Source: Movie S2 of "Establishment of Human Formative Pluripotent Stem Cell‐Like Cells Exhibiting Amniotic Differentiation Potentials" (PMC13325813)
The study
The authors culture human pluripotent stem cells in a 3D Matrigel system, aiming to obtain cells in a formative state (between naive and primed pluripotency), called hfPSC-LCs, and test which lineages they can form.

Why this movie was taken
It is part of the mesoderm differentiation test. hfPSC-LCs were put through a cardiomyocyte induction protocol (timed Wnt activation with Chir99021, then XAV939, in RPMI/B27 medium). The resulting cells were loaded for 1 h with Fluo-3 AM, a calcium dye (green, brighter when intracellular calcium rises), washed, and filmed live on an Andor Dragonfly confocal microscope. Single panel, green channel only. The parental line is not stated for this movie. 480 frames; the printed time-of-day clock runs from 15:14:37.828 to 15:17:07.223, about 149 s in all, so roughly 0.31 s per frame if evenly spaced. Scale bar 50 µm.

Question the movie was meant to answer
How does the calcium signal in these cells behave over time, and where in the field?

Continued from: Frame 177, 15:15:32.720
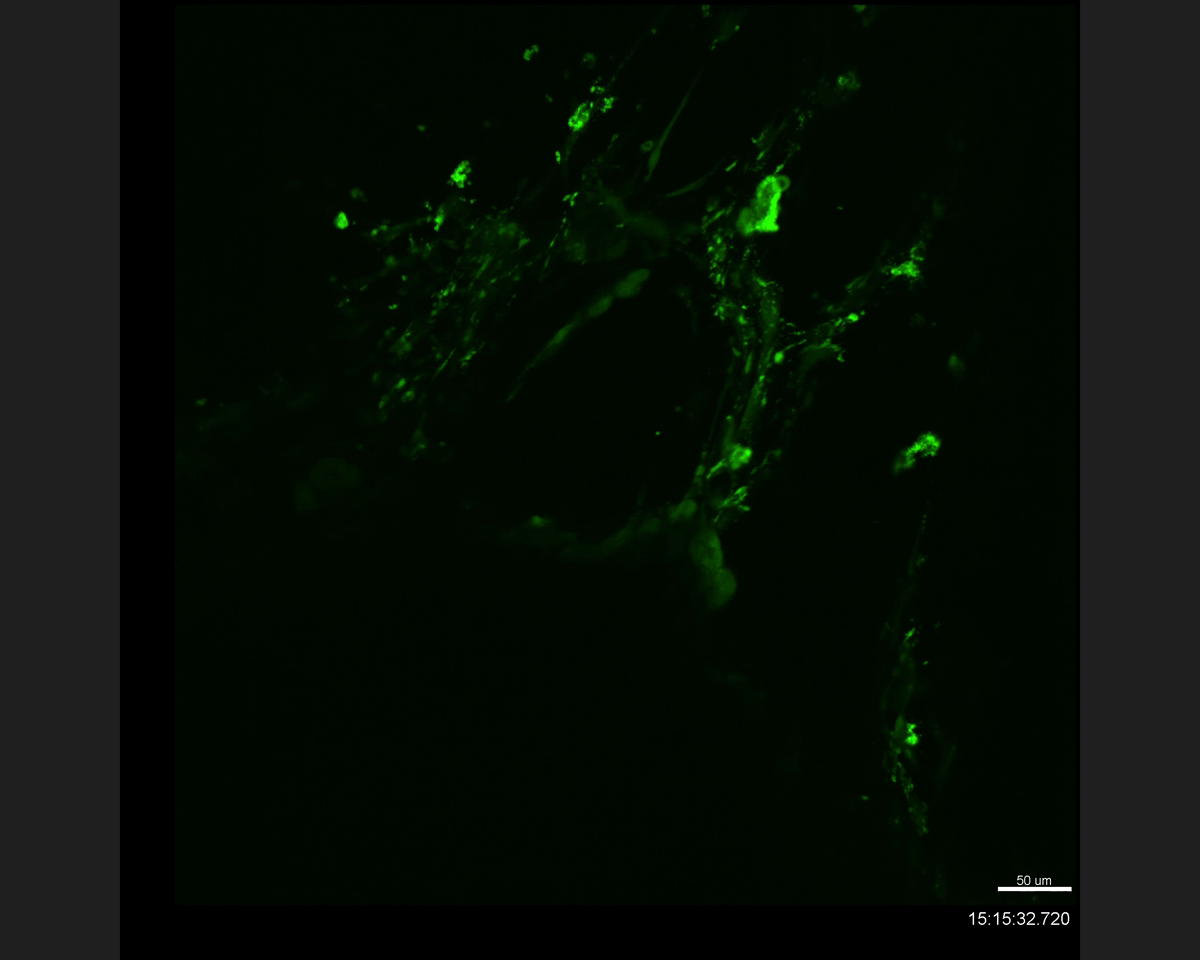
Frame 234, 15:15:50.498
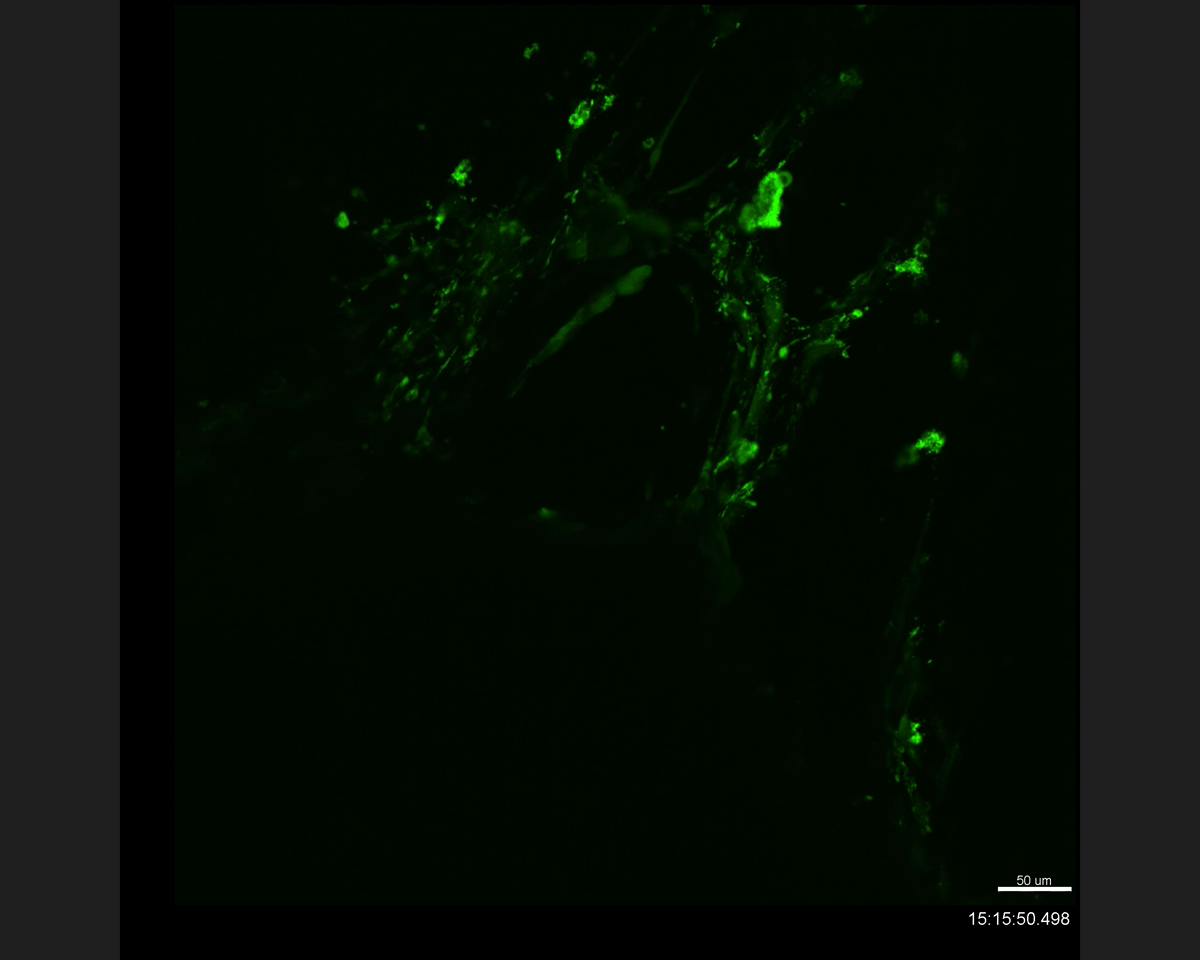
The arc and foot cells begin to lose their steady rhythm. After clearing the 15:15:32.720 transient they wait 3.7 s, then fire near 15:15:36.5, 38.9, 40.8, 43.6, 46.1 and 48.9, at intervals of about 1.9–2.8 s. The first and last of these are weaker: calcium rises less, and the grain at the arc's edge moves only 2–3 µm instead of 5–7 µm. Smaller transients probably activate fewer myofilaments. An unstable immature pacemaker or incompletely recovered stores could produce both the pause and the weak beats. By 15:15:50.498 calcium is low and the tissue relaxed.

The slender structure continues at about 1.3 s. Near 15:15:47.7 it releases calcium, starts to clear, and releases again about 0.6 s later, perhaps a premature beat. It never empties between beats, probably through incomplete clearance or a higher dye load, and it hardly moves, so focus is an unlikely cause of its swings.

The rounded pair does not fire in this stretch. The left-margin cells keep their own rhythm, and the strand grains move without flashing.

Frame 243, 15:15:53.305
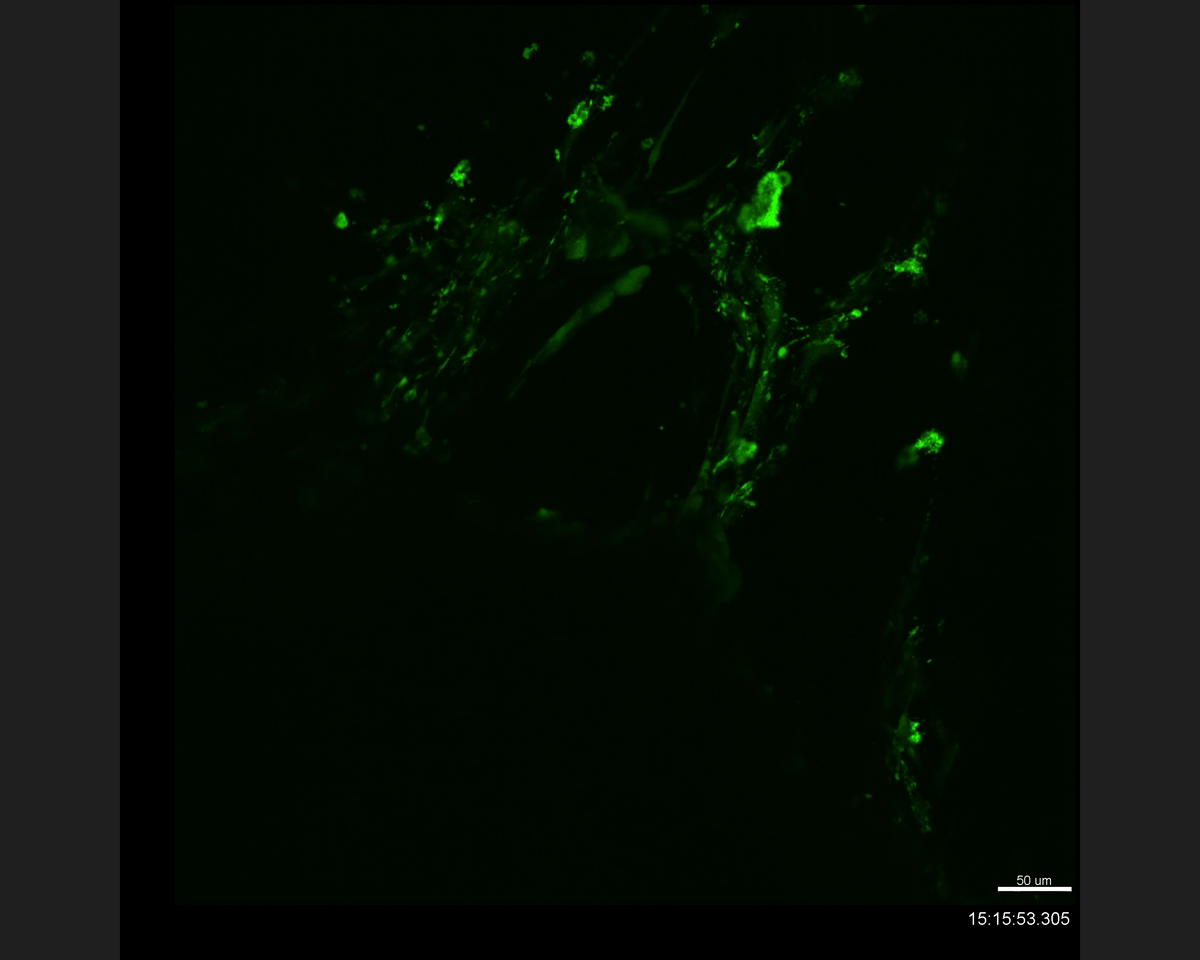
The arc and foot cells complete a calcium transient in under a second and soon start another. They fill together by 15:15:50.810, are nearly dark by 15:15:51.433, fill again at 15:15:52.993 and are mostly empty once more by 15:15:53.305. L-type entry and store release probably drive each rise; other stem-cell-derived cardiomyocytes need both, and SERCA to refill the store [PMC3069979]. Tissue near the arc is pulled by about 8 µm with each rise and returns as calcium falls, again linking calcium to contraction.

The slender structure peaks near 15:15:51.1 and again near 15:15:52.7, between the two arc beats, then declines by 15:15:53.305. The rounded pair fires for the first time in over 20 s: both cells have filled by 15:15:52.681, one frame before the arc. One of them fades quickly while the other is still near its peak at 15:15:53.305, so the two clear calcium at different speeds. At 15:14:55 the pair led the slender structure; here the slender structure is already rising when the pair fires. A fixed conduction path between them remains unlikely.

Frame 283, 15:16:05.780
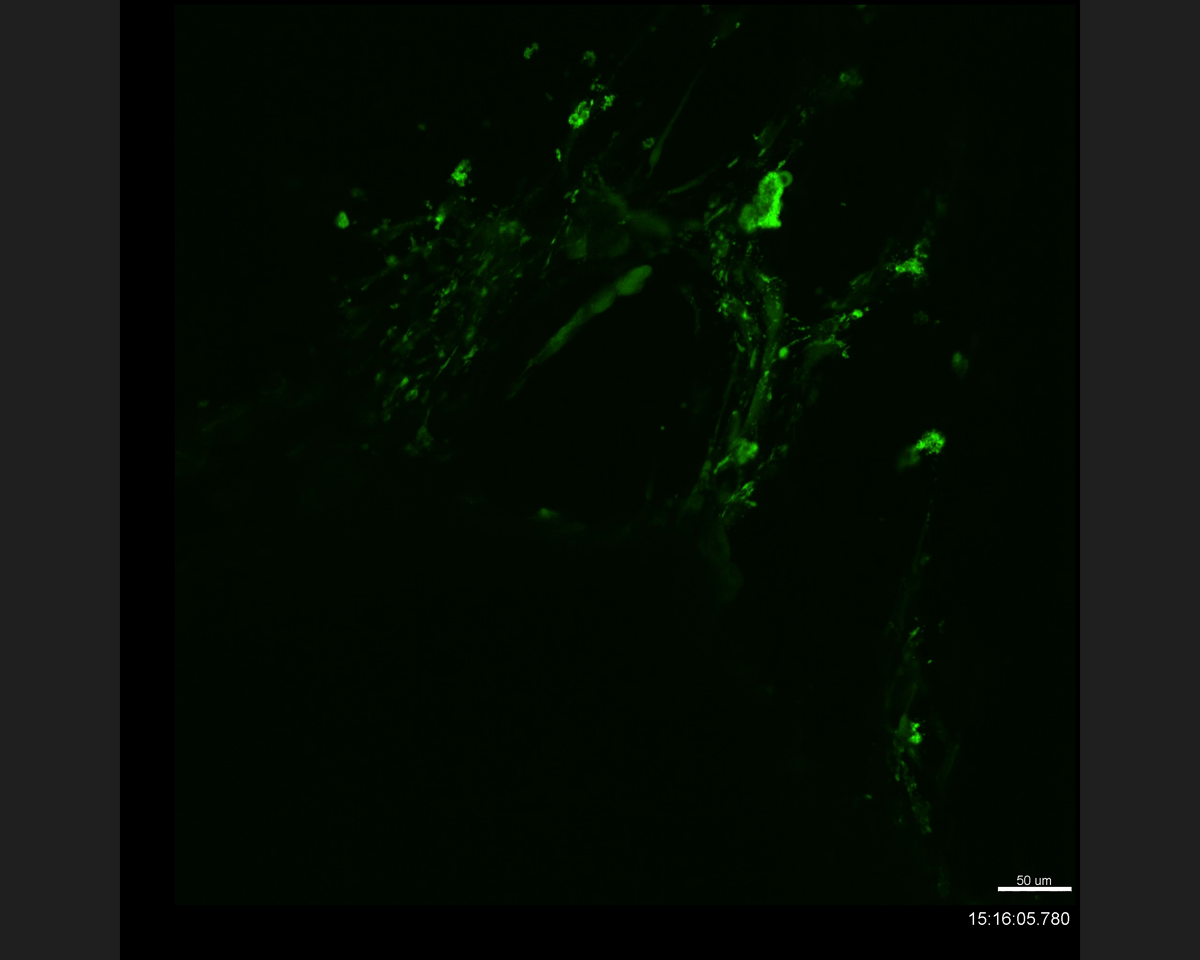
The arc and foot cells fire four more times, near 15:15:55.5, 58.0, 16:00.8 and 16:03.3, so they have settled back to one beat every 2.2–2.8 s. Each transient clears before the next: the cells are dark at 15:15:57.359 and again by 15:16:05.780. The beat near 15:15:58.0 is weak, with less calcium and under 2 µm of movement at the arc's edge, whereas the beats around it move the tissue 5–6 µm. Contraction strength therefore seems to follow the size of the calcium transient, although a brief peak can fall between frames.

The slender structure fires nine times, about every 1.4 s. It peaks with the arc at 15:15:55.488 but otherwise before or after it, as expected for chance overlap of separate pacemakers. The left-margin cells beat about every 1.6 s.

The rounded pair empties over about 3 s after its last transient and does not fire again here. SERCA and the exchanger probably do this slowly in these cells, which may lack the fast store uptake of a well-developed cardiomyocyte.

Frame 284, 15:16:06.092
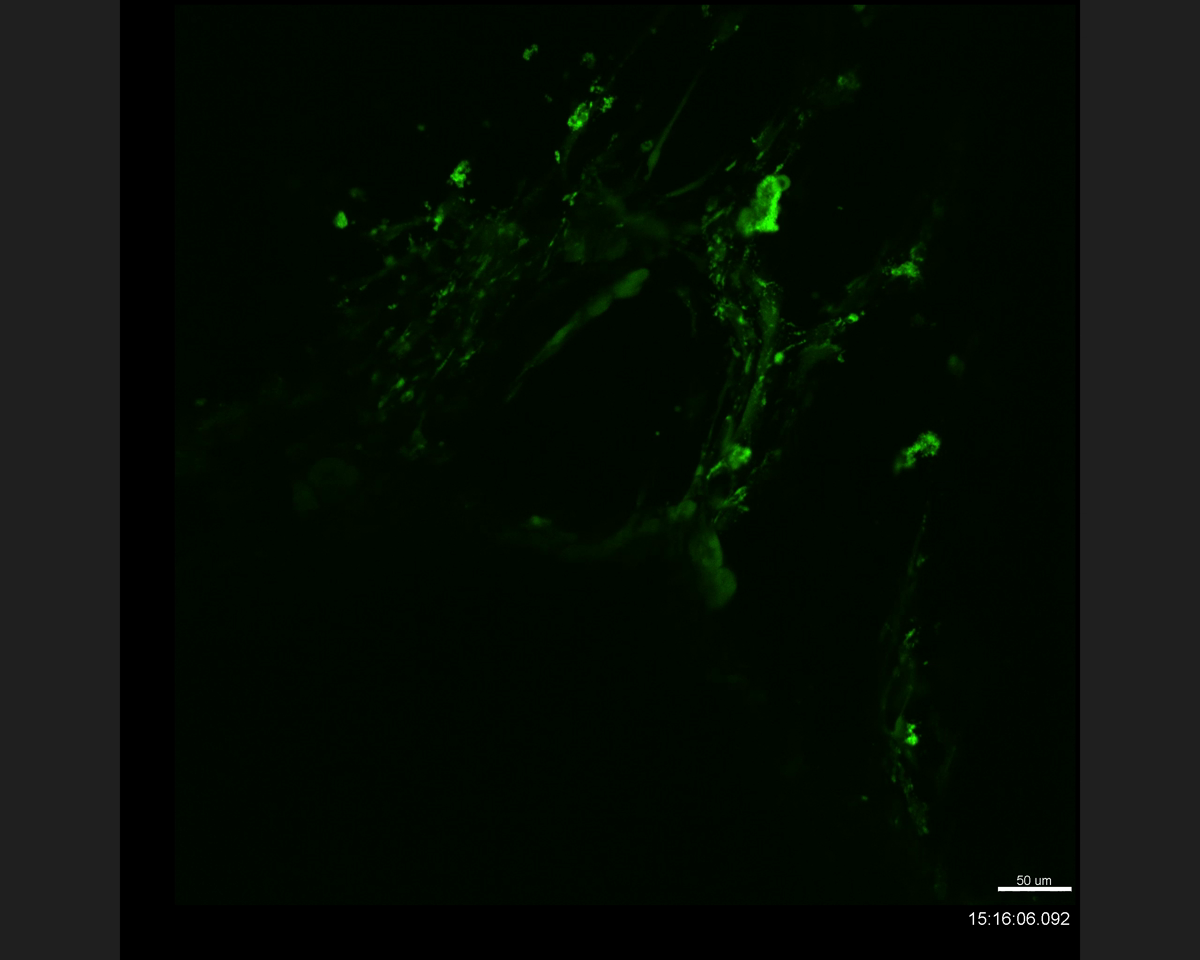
The arc and foot cells start another transient together, filling from near darkness within 0.31 s, with no visible order between them. The previous beat was 2.8 s earlier, and calcium was low in between, so clearance by SERCA and the exchanger is complete in time for the next beat.

The two rounded cells between the arc and the left margin fill in the same interval, as they have on every arc beat. This consistency makes a shared excitation, probably through gap junctions, the best explanation. The slender structure does not join and dims slightly, and the rounded pair beside it is quiet.

As calcium rises, the arc's edge grain moves about 8 µm and the lower strand about 6 µm, while the strand cells farthest away move less than 1 µm, again consistent with contraction. A clump beyond the strand sharpens, so some tissue also moves through focus, which may exaggerate the flash.

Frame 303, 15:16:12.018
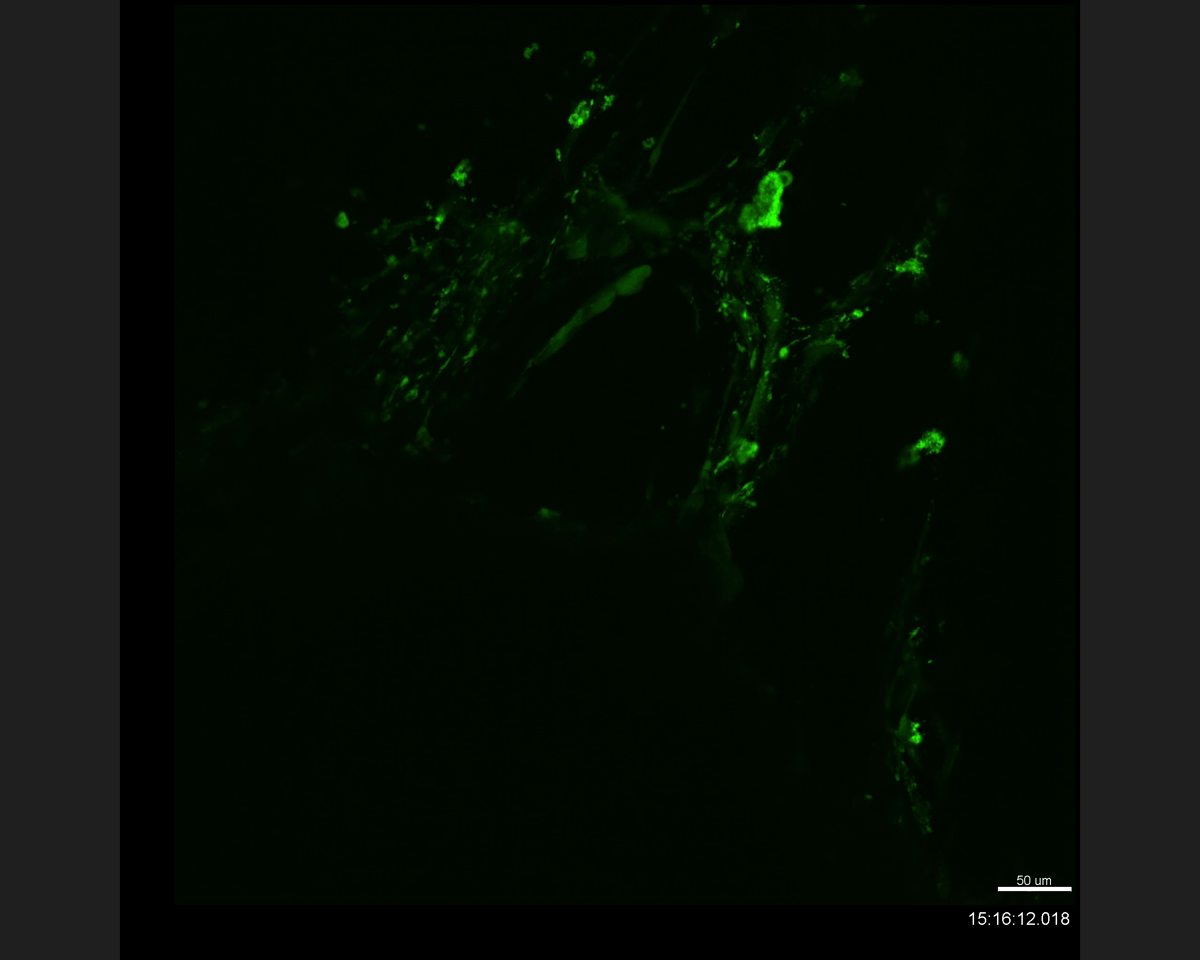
The arc and foot cells clear the calcium from their 15:16:06.092 beat within about a second, being near baseline by 15:16:07.028. They fire again at about 15:16:08.6, 2.5 s later, but more weakly: the transient is smaller and the arc's edge grain moves about 3 µm, against about 8 µm on the beat before. A smaller calcium release probably activates fewer myofilaments. They then stay low to 15:16:12.018, more than 3 s after that beat began, with the tissue relaxed. The two rounded cells toward the left margin follow both the beat and the silence.

The slender structure fires four times, near 15:16:06.7, 08.3, 09.5 and 11.1, so it beats about every 1.25–1.6 s. Its last two beats come with the arc and foot silent, again favouring its own pacemaker. Calcium falls only part of the way between beats, which suggests that clearance is unfinished when the next release begins, although a high dye load could look the same. The left-margin cells beat at a similar but separate rhythm.

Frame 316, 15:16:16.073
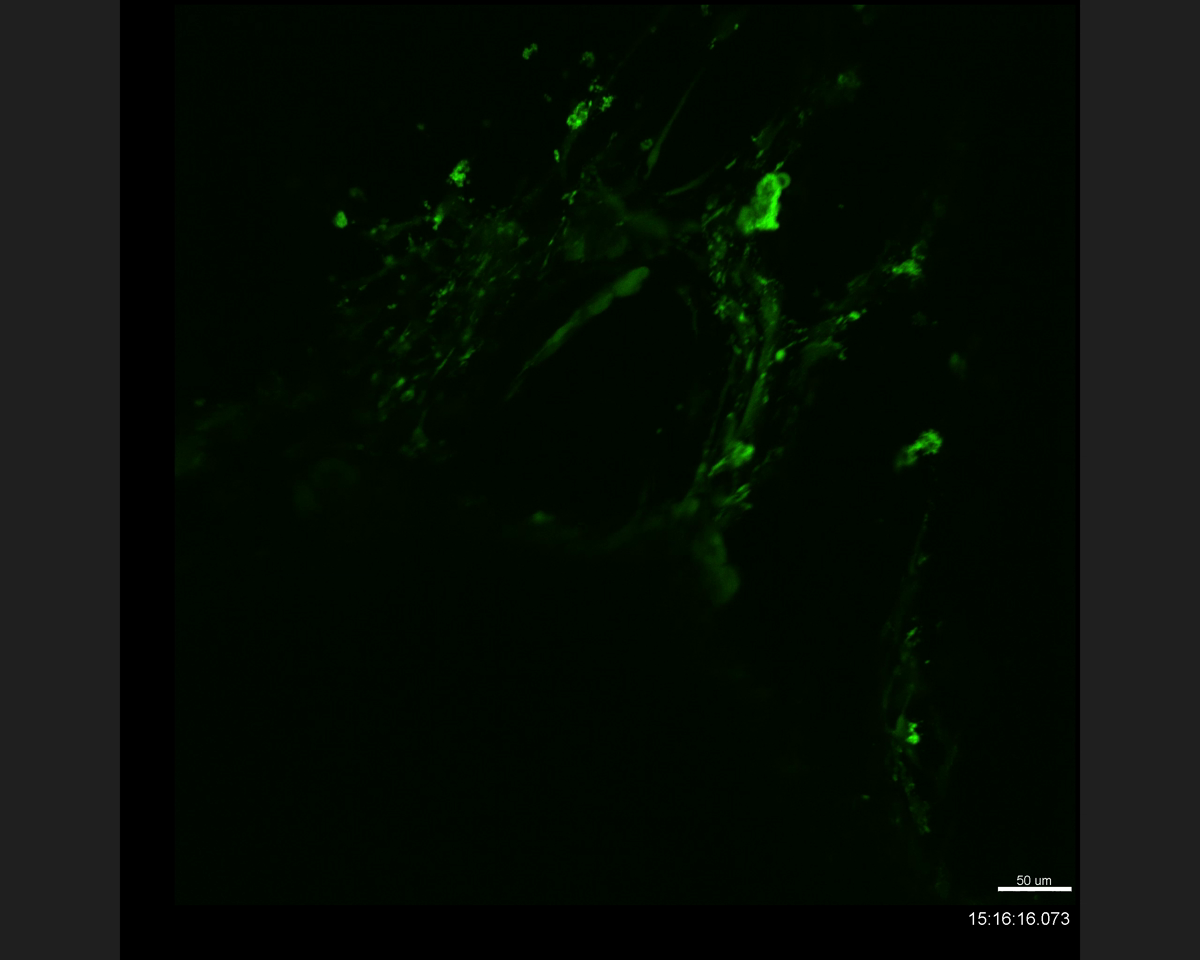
The arc and foot cells fire at 15:16:12.330, strongly enough to move the arc's edge grain nearly 8 µm, and then pause for more than 3 s before refilling at 15:15:15.761 on the clock's next quarter-minute, that is 15:16:15.761. Their rhythm is slower and less even than in the first minute, perhaps from an unstable immature pacemaker or excitation that sometimes fails to arrive. The new beat again shows calcium ahead of force: the cells are already near peak at 15:16:15.761 with the grain displaced about 3 µm, and about 5 µm by 15:16:16.073. The two rounded cells toward the left margin rise with both beats.

The slender structure peaks near 15:16:12.6, 13.9 and 15.1, about every 1.25–1.6 s. The last two peaks fall inside the arc's pause, which strengthens the case for separate pacemakers or conduction block. Each dip is shallow, consistent with a new release starting before SERCA and the exchanger have finished.

The left-margin cells also fire at 15:16:16.073, but on their own 1.6 s rhythm, so this overlap with the arc is probably chance.

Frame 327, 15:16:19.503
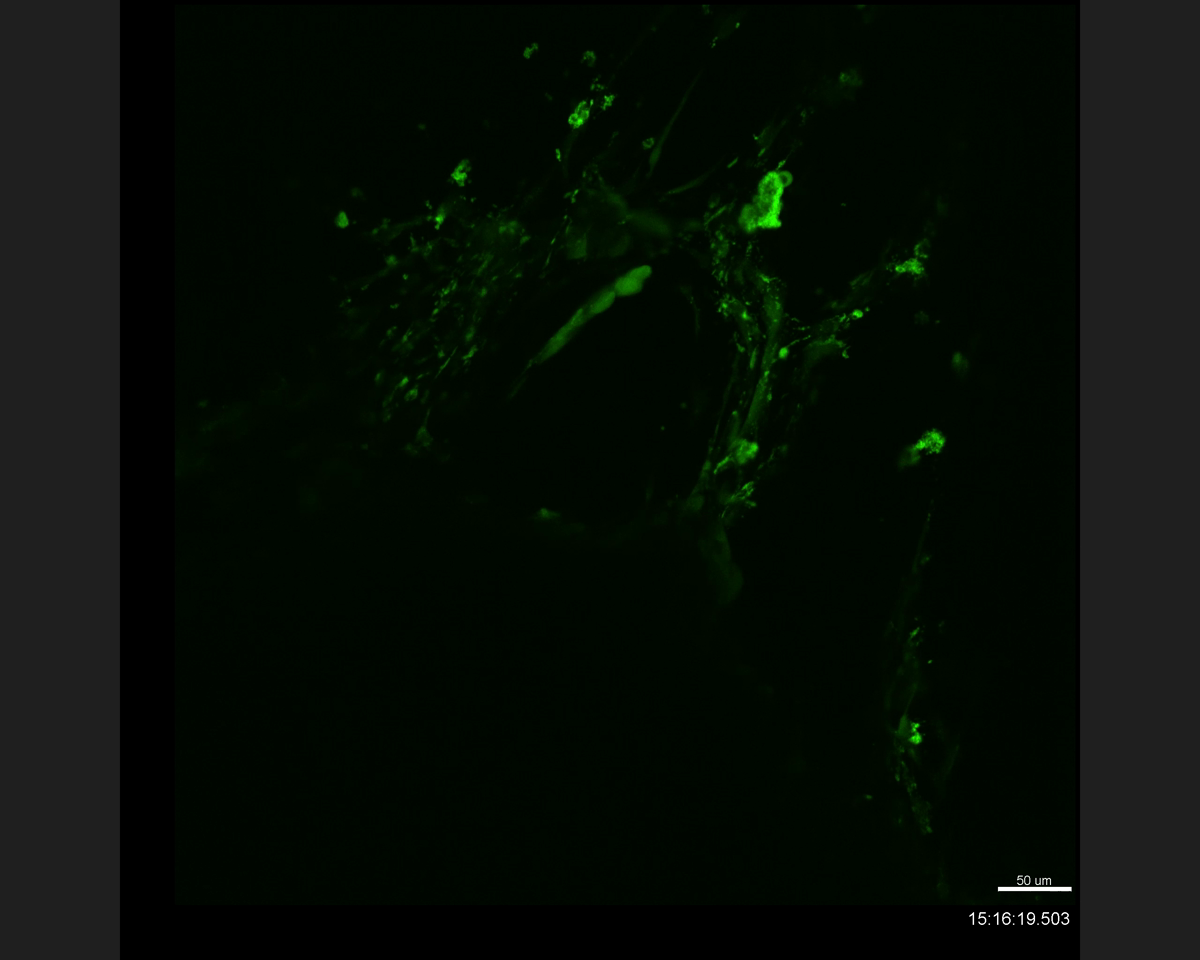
The arc and foot cells empty by 15:16:16.696, stay low for about 2.5 s and then fire again at 15:16:19.191, 3.1 s after their last beat. This transient is strong and brief: both groups fill within one 0.31 s interval, the arc's edge grain moves about 8 µm and the lower strand about 6 µm, and by 15:16:19.503 most of the calcium has gone and the tissue has sprung back. The two rounded cells toward the left margin fire and fade with them. A single excitation shared by these groups, followed by fast clearance and relaxation, fits well.

The slender structure releases calcium quickly and clears it more slowly, as expected for channel- and store-driven release followed by SERCA and exchanger uptake. It rises within about 0.3–0.6 s and fades over the following second, with peaks near 15:16:16.4, 17.9 and 19.5. Its last peak comes just as the arc empties, while its middle one falls in the arc's silence, so the timing between them still slides. Even its lowest level stays above background, though dye load could contribute.

